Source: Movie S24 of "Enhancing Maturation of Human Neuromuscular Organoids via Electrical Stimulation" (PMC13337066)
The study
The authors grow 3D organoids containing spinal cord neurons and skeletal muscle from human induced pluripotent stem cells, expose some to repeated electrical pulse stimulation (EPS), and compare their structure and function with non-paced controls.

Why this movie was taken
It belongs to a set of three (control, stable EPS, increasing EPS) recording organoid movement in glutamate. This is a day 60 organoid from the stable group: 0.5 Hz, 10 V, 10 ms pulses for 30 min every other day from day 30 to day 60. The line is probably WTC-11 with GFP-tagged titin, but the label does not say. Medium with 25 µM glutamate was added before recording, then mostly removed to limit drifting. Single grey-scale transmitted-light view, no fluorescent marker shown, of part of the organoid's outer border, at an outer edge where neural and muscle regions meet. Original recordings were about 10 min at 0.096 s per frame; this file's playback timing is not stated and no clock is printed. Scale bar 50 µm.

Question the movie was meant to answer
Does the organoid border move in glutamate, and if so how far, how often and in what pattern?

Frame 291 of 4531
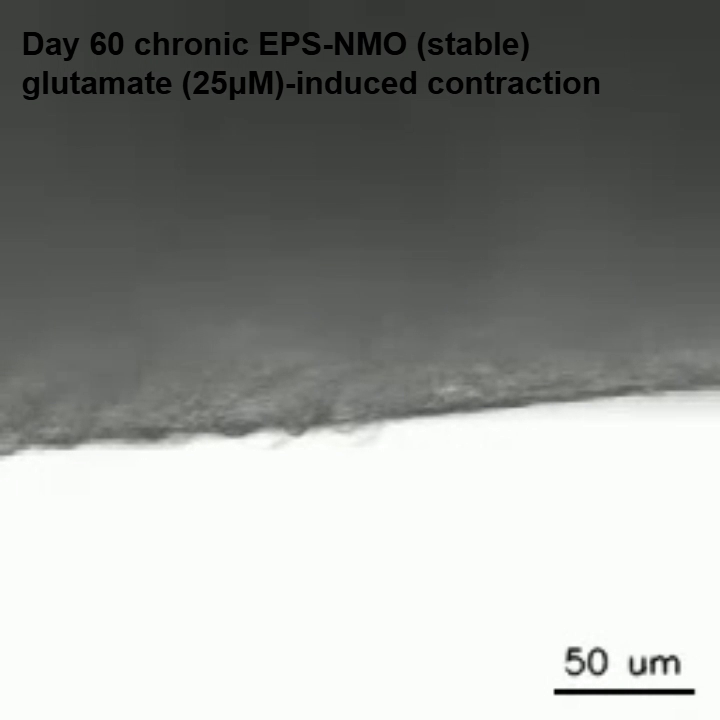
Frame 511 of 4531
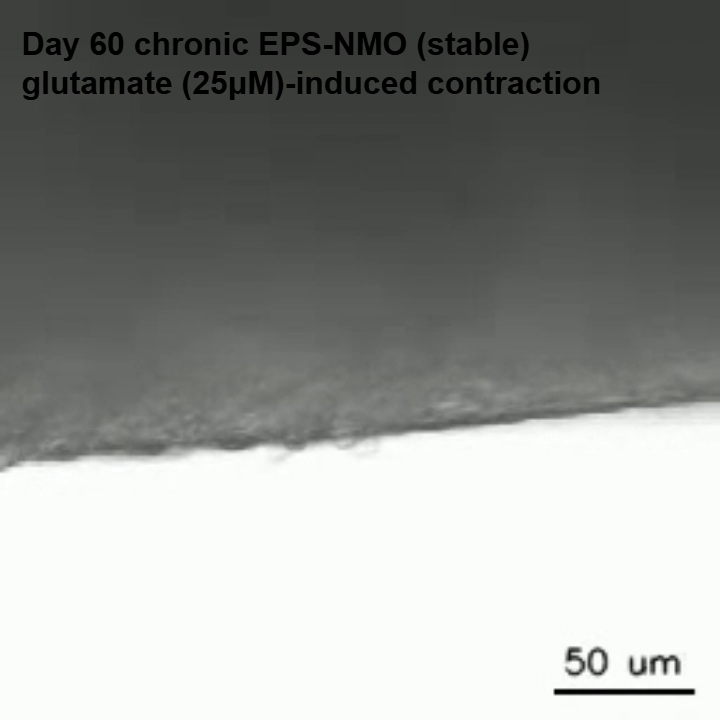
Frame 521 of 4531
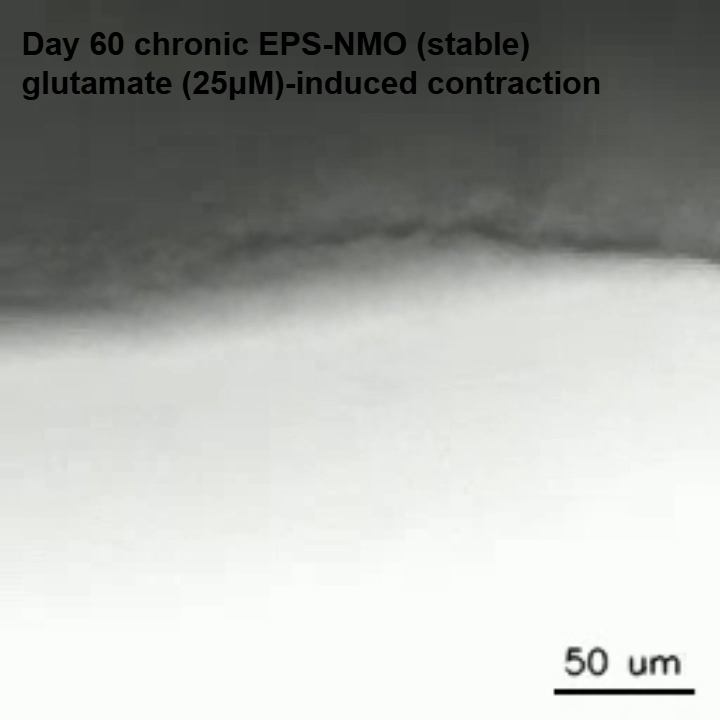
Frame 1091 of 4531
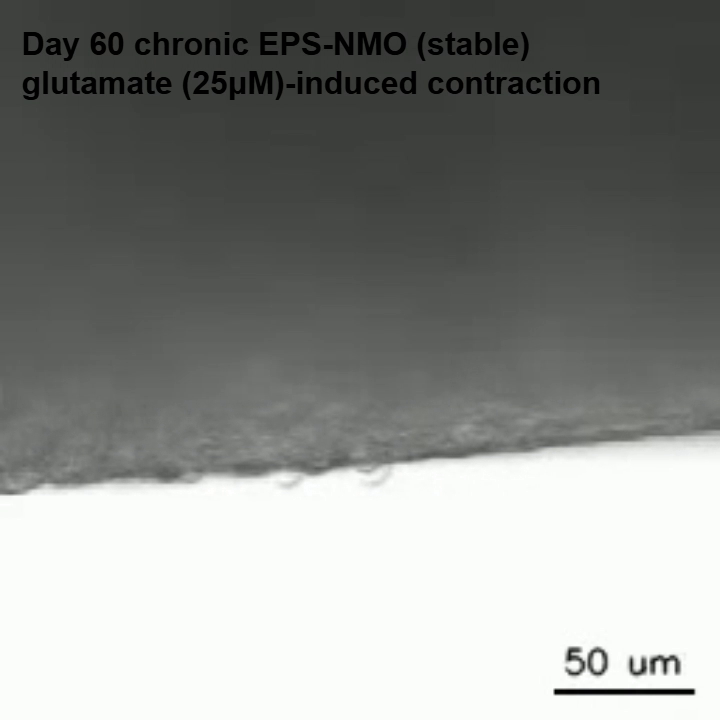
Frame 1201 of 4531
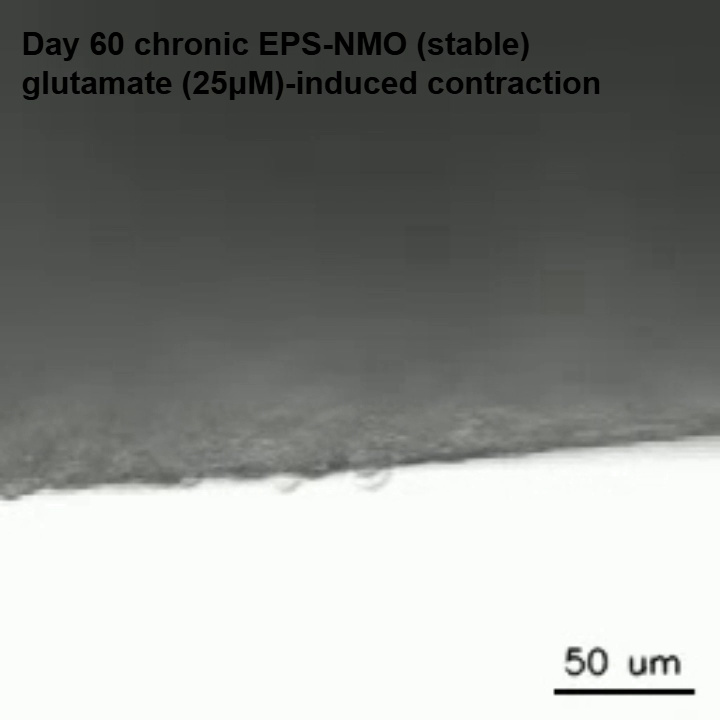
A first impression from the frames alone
Each strong contraction seems to leave the rim shifted a few micrometres along itself, as a staircase. Seen in frames, by eye from the close-ups: the more smooth-end projection holds a near plateau between strong contractions. It settles at a new plateau after each one, always displaced toward the smooth end. The steps are roughly 3-4, 4, 2 and 4-5 µm, and the last may still be relaxing. The outward creep has no equally clear steps: its pace is similar just before and across each contraction and declines smoothly. If this holds, the two axes have different causes: a smooth drift or slow relaxation outward, and a contraction-linked residual shift along the margin. Inference: muscle beyond the smooth end may not regain its full length, the matrix may yield slightly, or the organoid may slip or roll a little on the dish with each pull, a frictional ratchet. The notes considered a lasting shift only for the outward direction.

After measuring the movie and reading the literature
Strong twitches leave the organoid edge shifted sideways
After each of four strong contractions in one recording, the edge of a nerve-muscle organoid ended about 2-5 µm further along itself than before; the cause was not tested, and a small slip, turn or roll of the loosely resting organoid is the plainest reading.

What could not be tested comes first. The dish shows no fixed mark and the whole organoid is out of view, so slipping, turning and rolling cannot be separated. Drift-corrected steps in the other movies and a shuffled-event control were not run. No figure of the paper could be opened.

What is seen: a day 60 neuromuscular organoid, resting loose in a thin film of glutamate medium, contracts strongly four times, pulling its border inward 52-66 µm. After 4 of 4 of these, tissue along the rim ends further toward the smooth end than before. The middle patch steps by 3.7, 3.2, 2.3 and 4.6 µm, and by 4.1, 3.4, 1.9 and 4.5 µm at matched delay. Left and right patches agree in sign every time. A kymograph and a second tracker show the same pattern.

What weakens the word "staircase": each interval is a jump followed by slow recovery, and only the one before the fourth event is clearly level. With two recovery times, steps win in 2 of 3 patches, while the right patch slightly prefers slow drift. Of four smaller twitches, three leave at most 0.5 µm, but the one near frame 290 leaves 0.2-1.1 µm, so a sharp threshold is not shown. Step size does not follow contraction size.

The outward creep is best described without steps in 3 of 3 patches, so the contrast between the two axes holds in the 2 of 3 patches where steps win.

Cause is inferred. The patches shift together and the left-right stretch grows gradually, which favours repositioning of the loose organoid over local yielding. Sharpness declines smoothly, so refocusing alone does not explain it.

Other movies are mixed. S13 shifts 7-9 µm at its single large contraction, but along its earlier drift. S25 changes sign over three events. The control S23 shows at most 0.9 µm at two small twitches. With one organoid per group, nothing is claimed about training.

The paper's method measures shift across the aligned border and de-trends it; the text read reports no sideways residual. The nearest opened paper, PMC7190368, measures pillar displacement on a held construct. What remains new is a small residual shift in one free organoid: chiefly a caution that border displacement can include whole-body movement.

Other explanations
1. Slow along-margin drift plus slow recovery, looking like steps, about 25%. For: BIC prefers it in 1 of 3 windows, fit nearly equal in the others; drift is present in S13, S23 and S25; right window drifts +2.4 µm/1000 frames before event 1. Against: flat stretch 3400-3820; BIC in 2 of 3 windows.

2. Lasting tissue change (muscle length, matrix yielding), in or beyond the field, about 12%. For: left-right separation grows 3-4 µm. Against: it grows gradually, not at events. Off-field change not testable.

3. Full return given more time, about 5%. A power law forced to the earlier level fits worse in 4 of 4 intervals (middle window only), but modestly: 0.51 vs 0.47, 0.30 vs 0.23, 0.44 vs 0.34, 0.41 vs 0.36 µm.

4. Only a change of focal plane on the projections, about 2%. Interior texture shifts too; sharpness falls smoothly 5.5 to 2.1.

5. Stage jump or tracking error, about 1%. Two trackers and a kymograph agree; no fiducial to exclude a stage shift directly.

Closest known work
Nearest opened: PMC7190368 (passages). Rat spinal cord on engineered muscle contracts in glutamate, read as pillar displacement; it cites crawling and walking biobots. Same: neurally driven contractions displace a structure. Differs: held on a printed skeleton, force measured; no residual shift in the passages read. What is left as new: only the measured residual along-margin shift after contractions of a free organoid.

PMC8346474 (opened, passages): human sensorimotor organoids, contraction sites and frequency.
PMC5618030 (opened, passages): video tracking of cardiac organoid beating; kinetics only.
PMC7560679 (not opened, abstract opening): muscle-like hydrogel locomotion by shape change and friction modulation.
PMC10730704 (not opened, abstract opening): adherent human neuromuscular model.

Seven searches found no equivalent measurement; this does not show that none exists.

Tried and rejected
Refreshing tracker: a crash, then false locks on saturated background and after large contractions; replaced by fixed keyframes on edge-straightened strips, which recover the visible staircase. Search for fixed marks: the common pattern looks like compression blocks and scale-bar text. Drift proportional to outward creep: worse in 3 of 3 windows. Not run: drift-corrected steps for S13 and S25, and a shuffled-event-time control; only one call remained and it was kept for filing. The along-margin peak during contraction was not tracked, so no recovery fraction is claimed (an earlier draft's 70% is withdrawn). Playback time is unknown, so rates are per frame.

